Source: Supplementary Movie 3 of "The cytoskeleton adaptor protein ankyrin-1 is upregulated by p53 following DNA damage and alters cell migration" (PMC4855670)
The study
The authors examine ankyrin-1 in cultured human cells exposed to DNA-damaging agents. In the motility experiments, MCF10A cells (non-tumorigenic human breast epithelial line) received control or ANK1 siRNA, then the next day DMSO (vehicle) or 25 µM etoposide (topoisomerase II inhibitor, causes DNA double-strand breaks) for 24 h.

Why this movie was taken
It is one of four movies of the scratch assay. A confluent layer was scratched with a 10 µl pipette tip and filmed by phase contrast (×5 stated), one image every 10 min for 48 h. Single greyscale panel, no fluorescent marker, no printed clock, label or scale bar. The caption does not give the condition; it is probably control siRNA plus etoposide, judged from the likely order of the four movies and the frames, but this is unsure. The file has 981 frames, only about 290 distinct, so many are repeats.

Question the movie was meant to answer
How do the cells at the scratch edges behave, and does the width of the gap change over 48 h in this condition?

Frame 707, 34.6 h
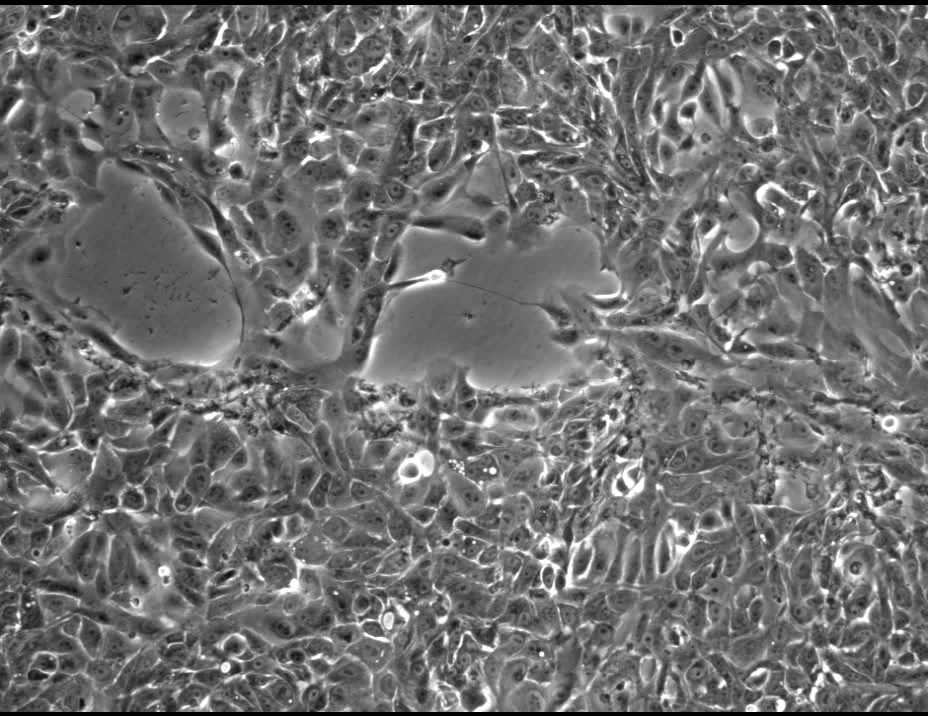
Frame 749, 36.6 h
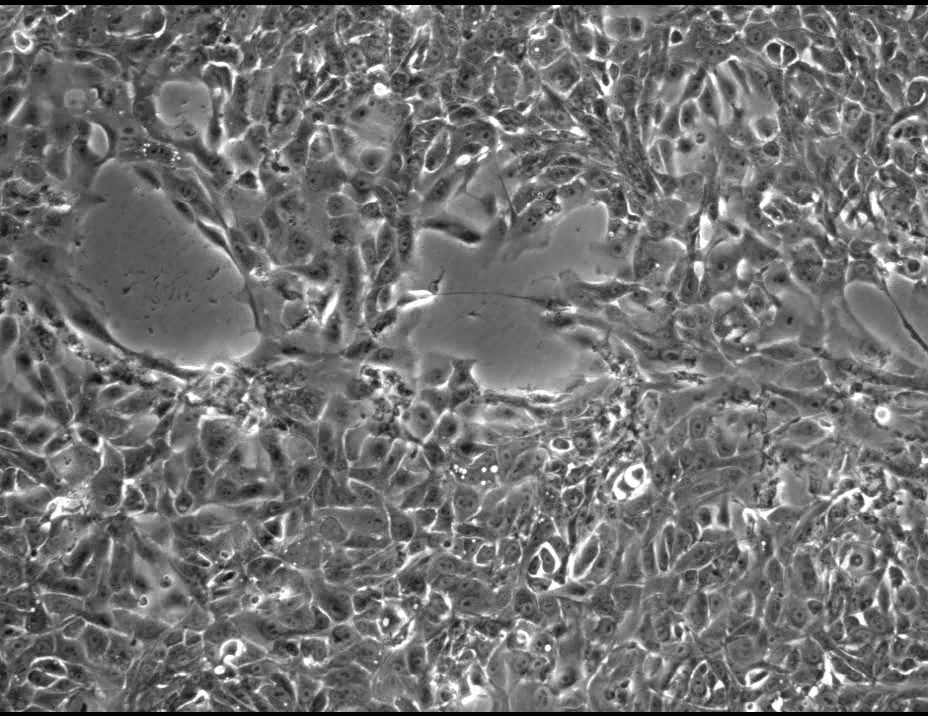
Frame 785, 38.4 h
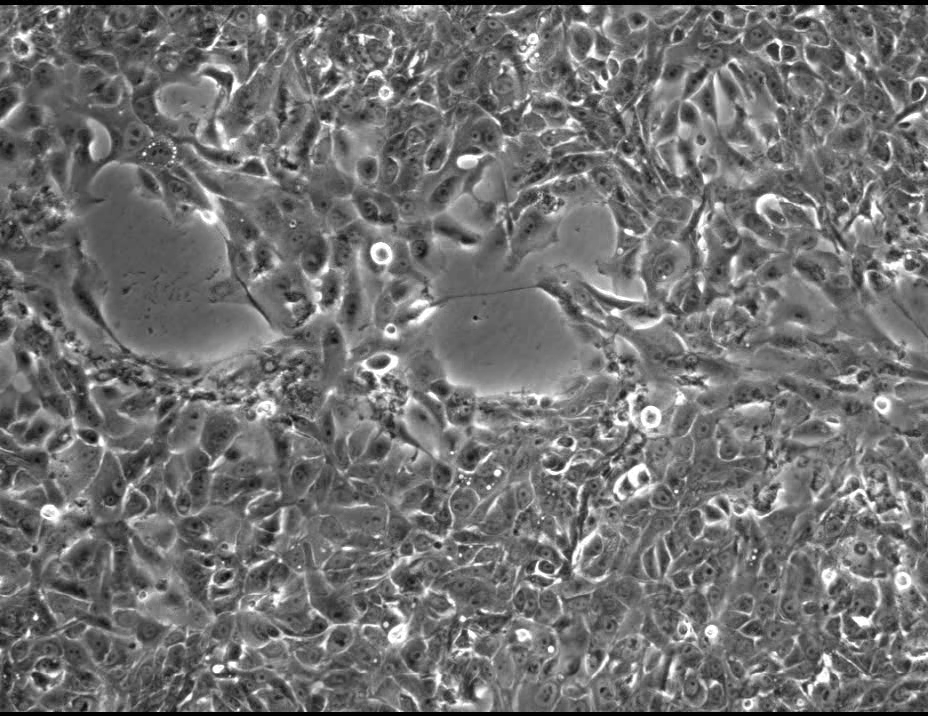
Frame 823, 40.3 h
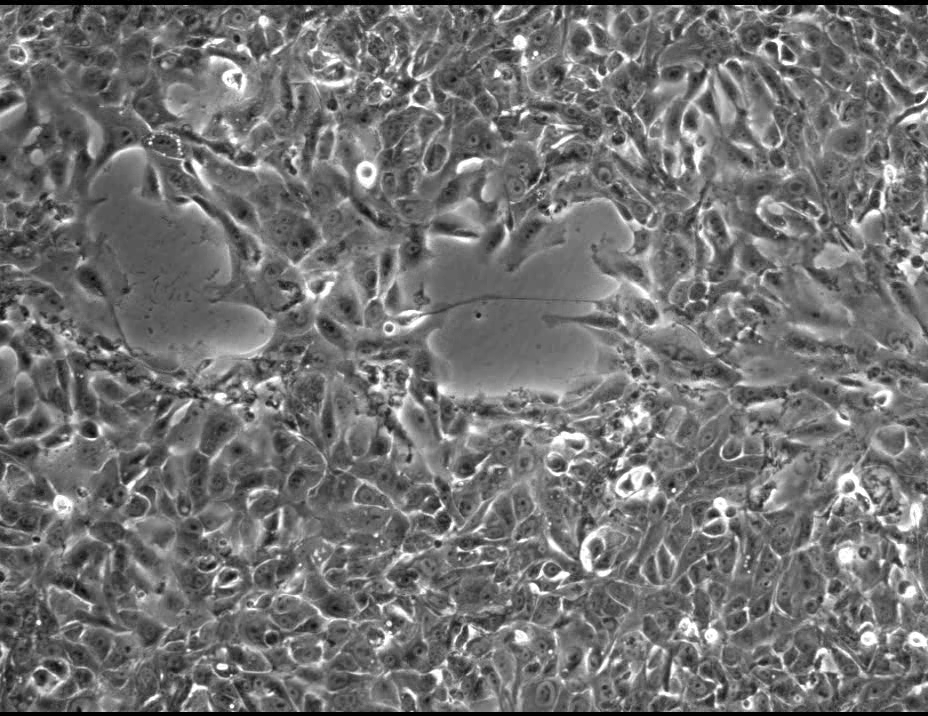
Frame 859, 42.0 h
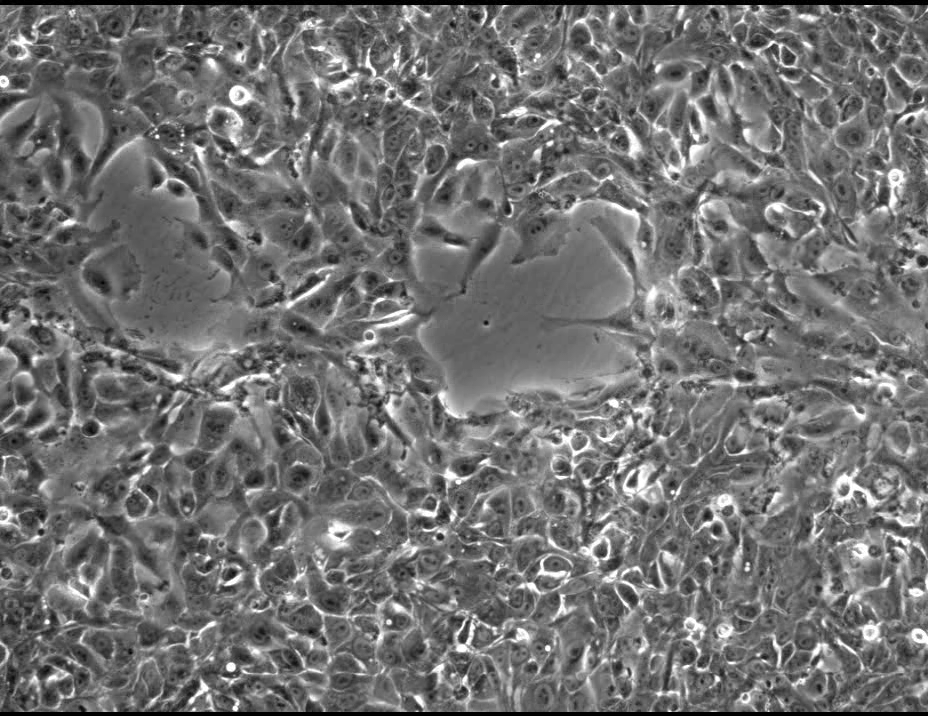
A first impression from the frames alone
Late rise in cell rounding, possibly delayed and partly synchronous mitotic entry after DNA damage. Seen: bright rounded cells are rare early and common across the sheets from about 34 h, with most at 40 to 48 h. The earlier count was about 6 new bodies in the first 6 h and about 70 in the last, a larger rise than in the other three movies. Some become two adjoining flat cells (45.5 to 46.0 h), others stay round. Known: topoisomerase II poisons cause checkpoint arrest, and cells can re-enter the cycle or slip after many hours, with successful or faulty mitosis. Inference: the rise could be release from G2 arrest, delayed death, or both. It comes after most closure, so it is not what drives the early advance. The drug condition is inferred and washout is not stated.

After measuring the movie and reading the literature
Etoposide-treated cells divide again, then many shrivel
In two scratch-wound movies that look etoposide-treated, only 2 of 57 counted division-like roundings start in the first 18 hours and the rest follow later, while of the bright round bodies I could follow late in this movie, shrunken, perhaps dying cells outnumber dividing ones.

The treatment is inferred, not stated: Movies 1 and 2 close fully, Movie 4 stays open and this movie closes partly, matching the order in Figure 5. No drug, death or cell-cycle marker exists, washout is unknown, and each condition has one field scored by one unblinded eye.

The reader's rise is there. New bright round bodies went from 5 to 86 per 6 h, the largest absolute rise of the four movies. Movie 4 shows a similar fold rise from fewer bodies. Against this, contrast rises in all movies, a loose threshold makes vehicle-like movies rise too, and 31 of 78 followed late tracks were false. The trend is secure; the number is not.

Fates narrow the meaning. Of 78 tracks starting at 30-44.5 h, 11 were mitotic roundings and 36, about 31 distinct bodies, were small, bright, shrinking or long-lived. At least five formed in place from flat cells. They look like dying or extruded cells, which is inference. Such bodies already occur at a low rate from about 12 h, so this is an increase rather than a new event. Bodies starting after 44.5 h, where the count peaks, were not followed to fate.

Mitosis follows another time course. Mitosis-like roundings per 6 h were 0, 1, 1, 5, 12, 5, 5, 5 here and 0, 0, 0, 3, 9, 4, 5, 2 in Movie 4: 2 of 57 before 18 h. The same detector found about 27 and 16 in the first 6 h of the vehicle-like movies. The pause is unlikely by chance in each movie. The 24-30 h peak is not significant in either alone, so synchrony is not shown. Vehicle-like division also declines late, to about 6 in 40-48 h in Movie 2.

Delayed mitotic entry is thus supported and fits the paper's ANK1-independent G2 accumulation, but it begins about 15 h before the late rise and does not grow with it. Free space at the gap could contribute: main-movie mitoses lie closer to it, Movie 4's do not. Whether dying cells had failed mitosis is untested.

The passages, figures and supplements read do not count these events. Delayed mitosis and delayed death as separate outcomes of double-strand breaks are known, as are etoposide's mitotic block and dose-dependent recovery. What remains is timing in this setting.

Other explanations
1. Late rise is mainly mitosis. Against: 11 of the 47 real late tracks; mitoses go 12 to 5 per 6 h while body tracks go 36 to 86 (2.4-fold). For: fate after 44.5 h is unread, though the mitosis census there finds only 5. 0.1.
2. Debris settling or drifting. For: rows 65 and 69 drift or are re-detections, and clear in-place formation was named for only 5 rows. 0.12.
3. Contrast or density artefact. For: loose-threshold counts rise in vehicle-like movies too, and 40% of late tracks are false. Against: stricter filters in two detectors show the excess in main, and about 31 hand-read bodies remain. 0.1.
4. Divisions restart because of free space, medium or scratch timing rather than checkpoint recovery. For: main mitoses lie nearer the gap than average cell area (mean rank 0.32; 0.5 is random). Against: Movie 4 shows none (0.49) despite an open gap. 0.2.
5. Cells die in or after faulty mitosis. Some mitoses are long (80-100 min), lobed or undivided; not testable without lineages.

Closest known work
PMC11735404 (opened by keyword passages), nearest: irradiated p53-compromised HeLa followed 120 h; death in a first mitotic attempt 24-48 h later, other deaths mainly in interphase, aberrant divisions including multipolar and slippage. Same: delayed mitosis and delayed death as distinct outcomes. Differs: radiation, p53-compromised cancer cells, reporters.
PMC5418196 (opened): RPE cells in continuous etoposide, no mitotic cells at 4 h, exit to senescence. Same drug and block; no restart in the passages read.
PMC12316910 (opened): RPE1, NCS pulse and washout; low damage permits mitosis, high damage collapses G2 to G1. 
PMC7564076, PMC6162282, PMC7502055, PMC11782647: search openings only.
What is left as new: only the timing in wounded MCF10A sheets, and its similarity in the two etoposide-like movies.

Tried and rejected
Brightness-and-shape detector caught mostly junctions; replaced by ring symmetry. A check had a template-cropping error; rerun in a check. Automatic counts were not used as mitosis counts. Edge bias of mitosis in main was not kept because Movie 4 lacks it. Longer rounding (median 4 frames, against 3 and 2 in 16 and 17 sampled vehicle-like mitoses) was not statistically tested and is not claimed as a finding. The 24-30 h peak and a stronger late loss in the ANK1-competent field were dropped as claims: the first is not significant per movie, the second lacks fate data in Movie 4. Not run: blind rescoring, per-cell normalisation, fate after 44.5 h, strips for Movie 1 after about 19 h.

